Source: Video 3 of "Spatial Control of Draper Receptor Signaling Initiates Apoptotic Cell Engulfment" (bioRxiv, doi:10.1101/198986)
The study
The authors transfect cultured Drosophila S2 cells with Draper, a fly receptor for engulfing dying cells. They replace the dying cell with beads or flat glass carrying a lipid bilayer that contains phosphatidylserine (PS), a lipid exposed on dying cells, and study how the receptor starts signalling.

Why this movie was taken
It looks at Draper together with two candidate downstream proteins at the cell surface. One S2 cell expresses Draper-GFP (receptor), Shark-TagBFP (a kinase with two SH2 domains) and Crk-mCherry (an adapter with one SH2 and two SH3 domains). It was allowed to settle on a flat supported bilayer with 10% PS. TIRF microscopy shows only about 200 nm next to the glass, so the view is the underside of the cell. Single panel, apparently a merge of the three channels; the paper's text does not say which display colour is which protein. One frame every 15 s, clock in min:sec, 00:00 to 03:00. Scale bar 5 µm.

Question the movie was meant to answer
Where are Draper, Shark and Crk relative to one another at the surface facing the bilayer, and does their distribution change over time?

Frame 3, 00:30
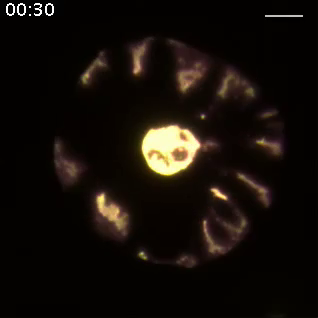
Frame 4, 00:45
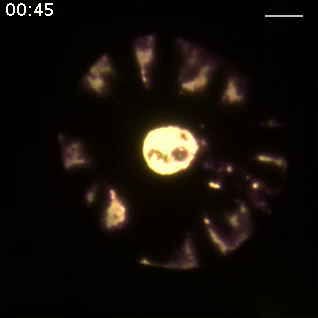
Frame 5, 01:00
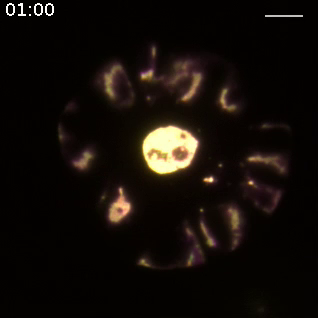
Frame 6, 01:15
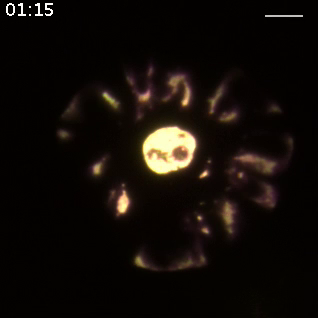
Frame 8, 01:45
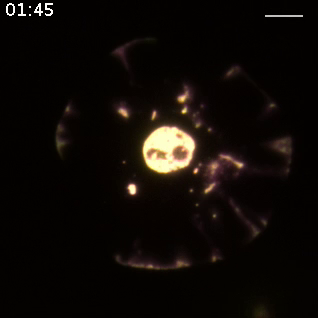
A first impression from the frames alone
Broad contacts hollow out into loops before condensing into crescents, bars and dots. Seen: the same form recurs in different sectors and in both generations of contacts. A filled wedge develops a dark interior with stronger signal on its outline, and earlier examples then collapse to a bar or dot. Even the dense flank cluster shows a small dark centre at 01:00 that is gone by 01:15. Inference: membrane may lift from inside the contact while its border holds, or the proteins may concentrate at the contact boundary as at a phagocytic front. Peeling from the outside alone would not make a hole.

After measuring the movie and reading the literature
Some cell contacts become hollow before shrinking
In one fly cell, six of seven examined contact patches looked hollow at some time, but only one clearly went from filled to ring to bar, and why the middle dims was not tested.

The cause of the hollows is untested: deciding it needs membrane height, which no movie here records.

A cell trying to engulf flat glass touches it through radial wedges at its edge. The first reader proposed that wedges hollow into loops, then condense to crescents, bars and dots.

The hollows are real in this one cell. Six of seven sites had a closed dim interior: 34-42% deep at lower right (frames 2-3), top left, right and flank (frame 5), but only 20-24% at two sites in frame 13. Noise is about 0.3 grey levels. Interiors keep roughly 40-80% of rim signal in all channels, so they are dim rather than empty.

The sequence is much weaker. It is complete and clear at one of seven sites: top left, filled at frame 4, ring at 5, bar at 6. The flank is a lesser example. Lower right starts with two arms and ends as two bars; right goes from hollow to filled; left frame 7 is an open V; the frame 13 loops have no future frames.

Shrinking was mostly loss at two of three measured sites: 68% at top left in 15 s and 82% at the flank, against 25% at lower right. The boxes were hand-drawn, and the top-left value may be overstated by a neighbour.

Video 4, another cell with Draper and the actin reporter Lifeact, is the nearest available test. In 17 of 17 larger dips (one duplicated) Lifeact is dim too, at a median 0.60 of rim against 0.42 for Draper. That suits membrane farther from the glass. But Lifeact dims less in 16 of 17, the search favoured joint dips, and many are gaps between contacts. Small interiors chosen on Draper keep 0.875 of Lifeact, 12 of 12, while choosing on Lifeact reverses the pattern. Joint dimming of receptor and its recruited effectors in the main movie separates neither model. Video 2 gave no peripheral hole in 100 frames; Video 6 detections were not inspected.

The paper's Fig. 2 shows edge clusters, inward flow, three-protein overlap and filled wedges; Fig. 4C shows phosphatase in wedges where the receptor is absent. I found no mention of hollowing in the passages read. Fc-receptor clusters forming at ruffling edges and moving inward in macrophages are the nearest known behaviour. Only the hollow intermediate would be new.

My best guess is uneven contact of a moving lamella, about 55%. Border sorting of Draper within a flat contact remains possible. Two-angle TIRF with a membrane dye and actin, every 1-2 s, would decide.

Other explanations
1. Receptor and effectors redistribute within a flat contact (about 20%). For: in Video 4, interiors found on Draper keep a median 0.875 of rim Lifeact against 0.525 Draper, Lifeact higher in 12 of 12, all 48 px or smaller. Against: Lifeact-selected interiors show the reverse (29; Draper 0.76, Lifeact 0.55), so selection matters; chroma compression may soften Lifeact; signal was not conserved in 2 of 3 sites. Lower right (-25%) is the site most compatible with it.
2. Separate strips joined by the cell edge (about 15%). Fits lower right and left f7, 2 of 7; does not fit the top-left ring or flank hole. It overlaps in geometry with the best guess.
3. Phosphatase-filled interiors (about 5%): Figs 3C and 4C show Ptp69D where Draper is absent; untested in this cell.
4. Noise or display artefact: rejected for the 34-42% holes, which far exceed noise; no top-left pixel is saturated. Ordinary mottling is not excluded for the two f13 holes.

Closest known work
Nearest, PMC4789268 (opened, passages): Fc-gamma-receptor microclusters in macrophages on IgG bilayers form at ruffling leading edges, detach and move inward under TIRF. Same: planar frustrated phagocytosis, edge formation, inward flow. Differs: receptor, cell; no hollow contact stage in the passages read. What is left as new: only the hollow intermediate at a Draper wedge, complete in 1 clear case.
PMC10715734 (opened, passages): B cells spread then contract, with inward actin foci. Differs: ring-like structures span the whole contact zone, and receptor density in clusters rises.
PMC12936205 (opened, passages): outward TCR microclusters on actin waves; distant.
PMC6663088 (not opened, abstract seen in search): polarized TIRF of membrane curvature, a useful method.
My searches showed no paper on hollowing Draper wedges; they cover titles and abstracts only.

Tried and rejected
Noise or saturation as the cause of the deep holes. Condensation with conserved signal as the general account: 2 of 3 sites lost most signal, one lost 25%. A general filled-hollow-dot order: right runs in reverse, lower right starts two-armed, left f7 is open. Draper-selected Video 4 holes as proof against lifting: reverse selection gave the reverse result. Joint dimming of the three main-movie channels as evidence for lifting: dropped, since effectors follow the receptor in either model. Synapse pits near (179,153) excluded as not peripheral.

